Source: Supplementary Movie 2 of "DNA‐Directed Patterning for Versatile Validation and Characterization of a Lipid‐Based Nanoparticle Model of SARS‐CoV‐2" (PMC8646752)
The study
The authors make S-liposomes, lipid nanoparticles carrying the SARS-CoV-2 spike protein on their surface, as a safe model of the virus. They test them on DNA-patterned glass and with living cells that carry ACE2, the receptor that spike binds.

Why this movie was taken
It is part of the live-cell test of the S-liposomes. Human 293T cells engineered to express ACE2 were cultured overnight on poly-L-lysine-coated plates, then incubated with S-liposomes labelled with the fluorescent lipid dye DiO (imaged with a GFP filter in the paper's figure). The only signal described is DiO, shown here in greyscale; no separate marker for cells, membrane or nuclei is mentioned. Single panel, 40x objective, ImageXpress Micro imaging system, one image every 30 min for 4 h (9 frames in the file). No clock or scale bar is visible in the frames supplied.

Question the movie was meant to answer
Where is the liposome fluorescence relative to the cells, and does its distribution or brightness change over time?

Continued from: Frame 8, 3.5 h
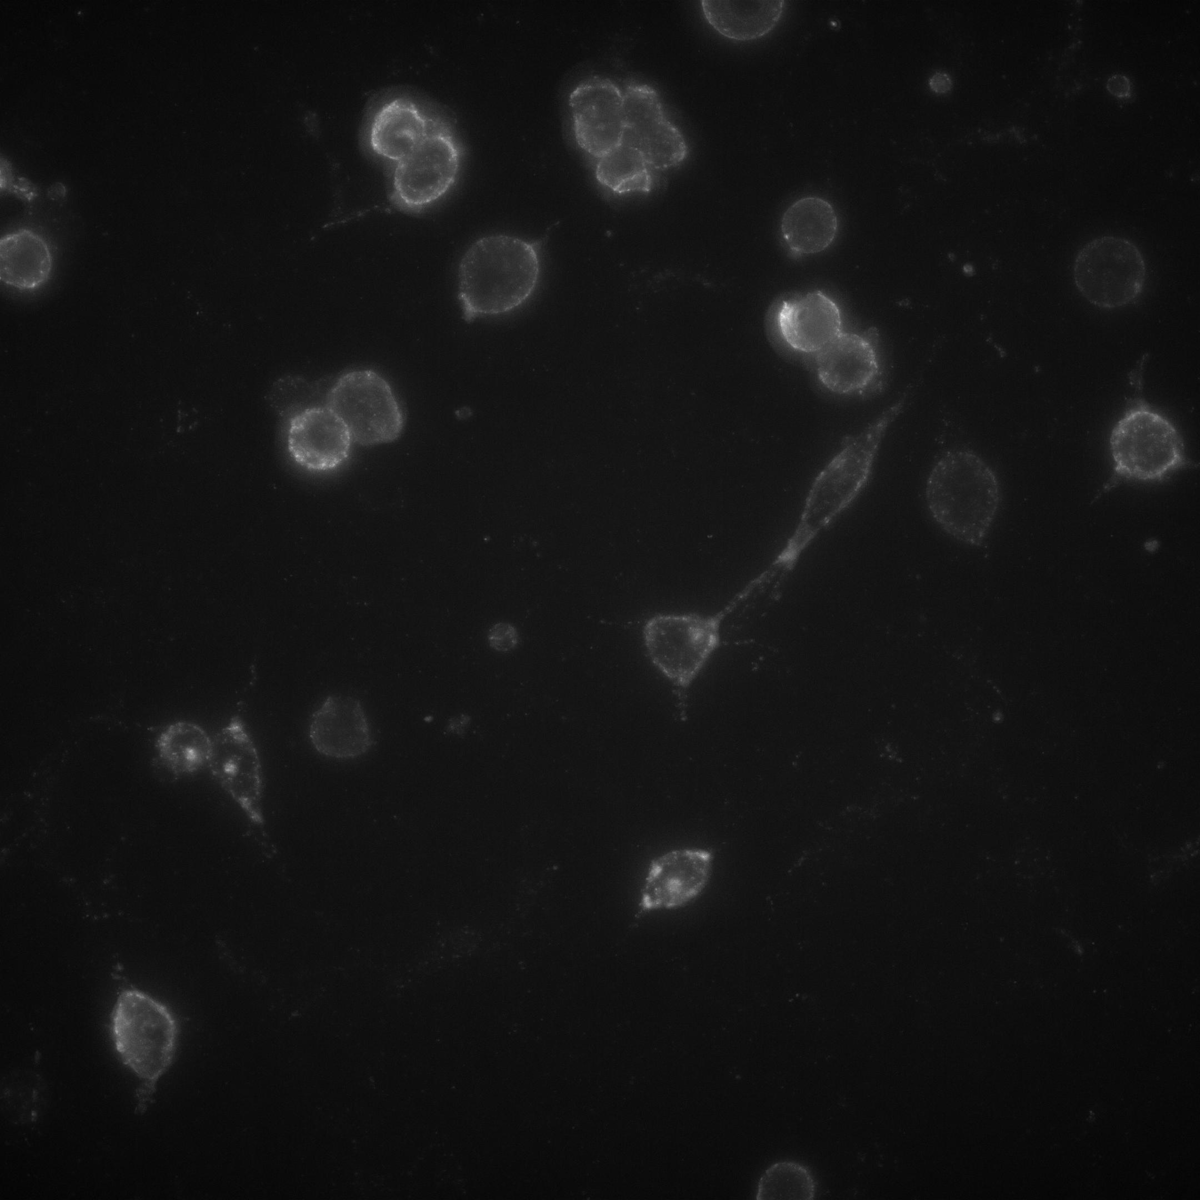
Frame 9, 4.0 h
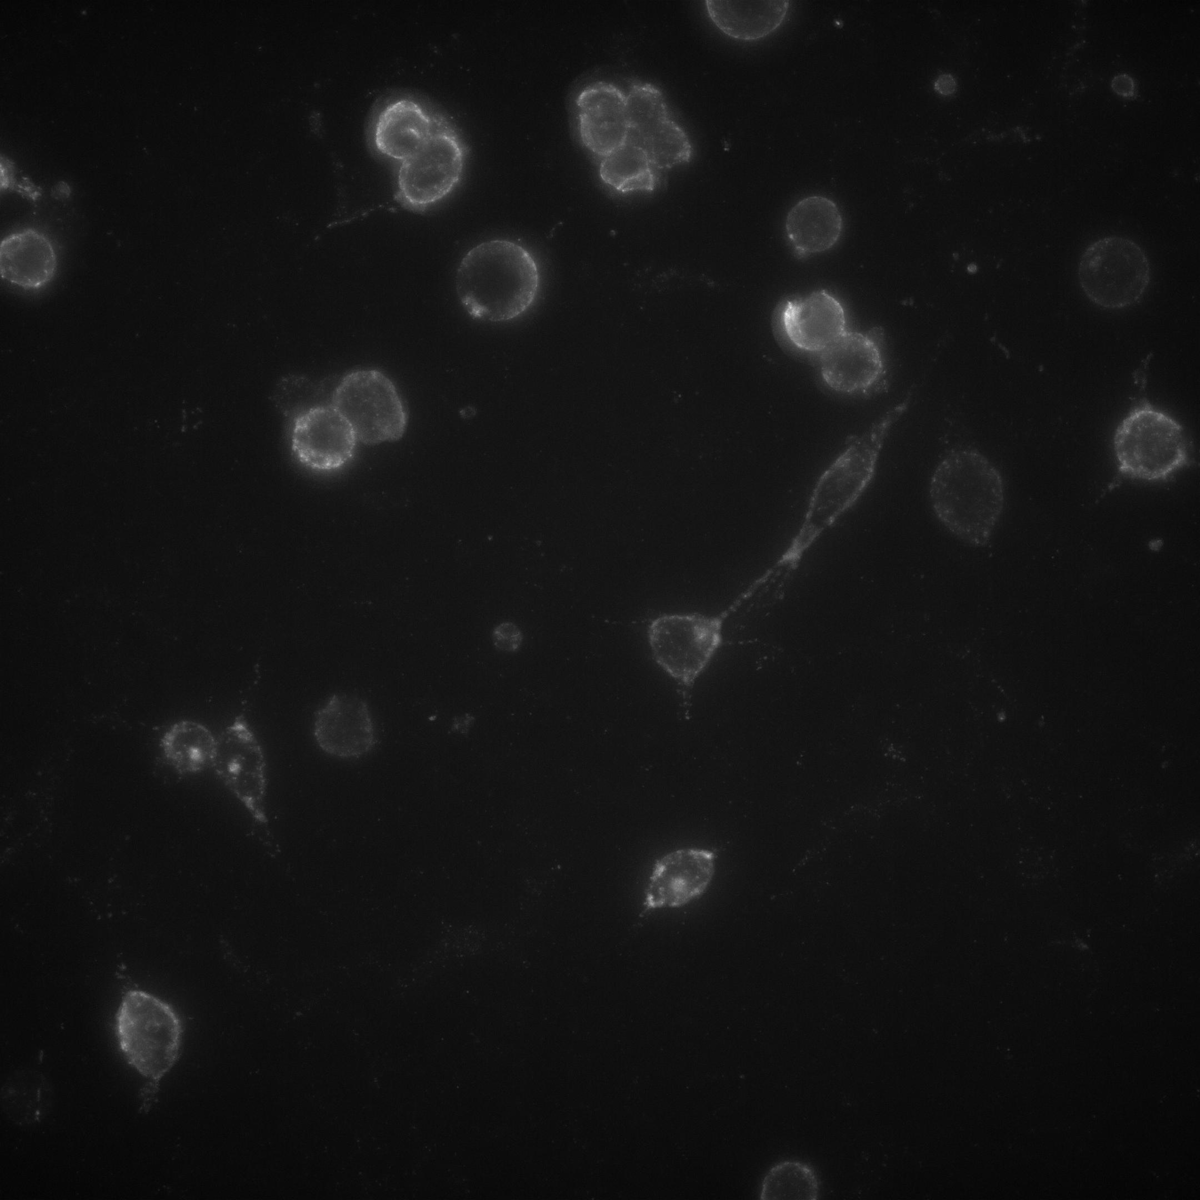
The two-pointed cell has finished rounding up, pulling its remaining attachments into a nearly circular outline. Its lower tuft is now a spotted bright patch at the cell margin, and the opposite margin carries a broad bright crescent around a darker centre. The cell's total DiO has changed little, so both are probably S-liposome lipid carried along as membrane gathers and the cell deepens, rather than new binding or uptake. Beyond the crescent, a faint scrap of the thread remains on the glass, separated from the cell. That supports the retraction-fibre reading, with the outer part of the fibre left behind. Cortical tension probably drives the rounding, but this movie cannot tell mitotic entry from loss of adhesion: cells leave retraction fibres in both cases (PMC10165398), and no division is visible.

Elsewhere the pattern holds: labelled rims, the beaded link and the flank patch persist, and the few central clusters have not grown. Over 4 h, most visible DiO lipid therefore stays at the cell surface after a gain that was largely complete by about 2 h, with probable internal stores in only a few cells. Dependence on ACE2 would need a control without spike or receptor.

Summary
The 293T cells carry ACE2, and S-liposomes carry the spike protein that binds it but no viral genome. At 0 h, cells already held weak, patchy DiO at rims, edges and protrusion tips. By 0.5–1.0 h most had spotted or nearly continuous rims, consistent with particles collecting on the plasma membrane and perhaps passing dye into it; spots on open glass tripled in the first half hour, and a focus shift probably added to the gain. Cell signal kept rising to about 2 h, then levelled off. A few cells, notably the small touching pair and the diamond-shaped cell, held central clusters, probably endosomal stores, which brightened up to 1.0 h and then mostly dimmed slowly in place. From 1.0 to 4.0 h the topmost pair and the group of four gained about 75–80% in DiO signal and several other cells a quarter to a half, while a few faint round cells stayed flat or declined. Cells also reshaped: a flank fold formed at 1.5 h and broadened into a lasting bright patch, and the two-pointed cell held its shape for about two hours before rounding up by 4.0 h.

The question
The movie answers this partly. DiO lies mainly at cell margins, in continuous or spotted rims (1.0–4.0 h), with central clusters in few cells and weaker spots on processes and glass. The cell-associated signal rises steeply to 1.0 h, by about a quarter more to 1.5 h and about a tenth more to 2.0 h, then stays nearly level; a second field filmed the same way follows a similar course. The plateau could mean supply or binding sites running out, or uptake balanced by loss or bleaching. The broad distribution changes little after 1.0 h; most local changes follow membrane folding, lipid redistribution or rounding. Sustained inward movement is not evident. Widefield images cannot separate surface particles from internal ones, or intact liposomes from transferred dye, and focus confounds the early rise. Without a control lacking spike or ACE2, receptor dependence remains untested.

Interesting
1. Neighbouring cells differ strongly in labelling. The left touching pair has one bright, spotted cell and one dimmer cell, and a few isolated round cells never gain much. Uneven ACE2 could explain this, but so could cell health or focus. The difference is clear, its cause uncertain; ACE2 staining with per-cell DiO measurement would test it.

2. Beaded processes link the spindle-shaped and triangular cells: a faint dotted line lay there at 0 h, and a second spotted strand is visible by 2.0 h. A detached thread remains beside the rounded cell at 4.0 h. Retraction fibres are likely and a nanotube-like bridge is possible, but lipid transfer between cells was not seen. Faster confocal imaging with actin and membrane markers, plus bleaching of one cell's DiO, could distinguish them.

3. Central clusters persist, but after 1.0 h they dim by about a quarter in both cells of the small pair and by about a tenth in the diamond-shaped cell, while that in the triangular cell holds. Endosomal processing, recycling, bleaching or focus could explain this; confidence is low, since faintly labelled cells also lose about 10–20%. Z-stacks with endosome and lysosome markers, and endocytosis blockers, would help.

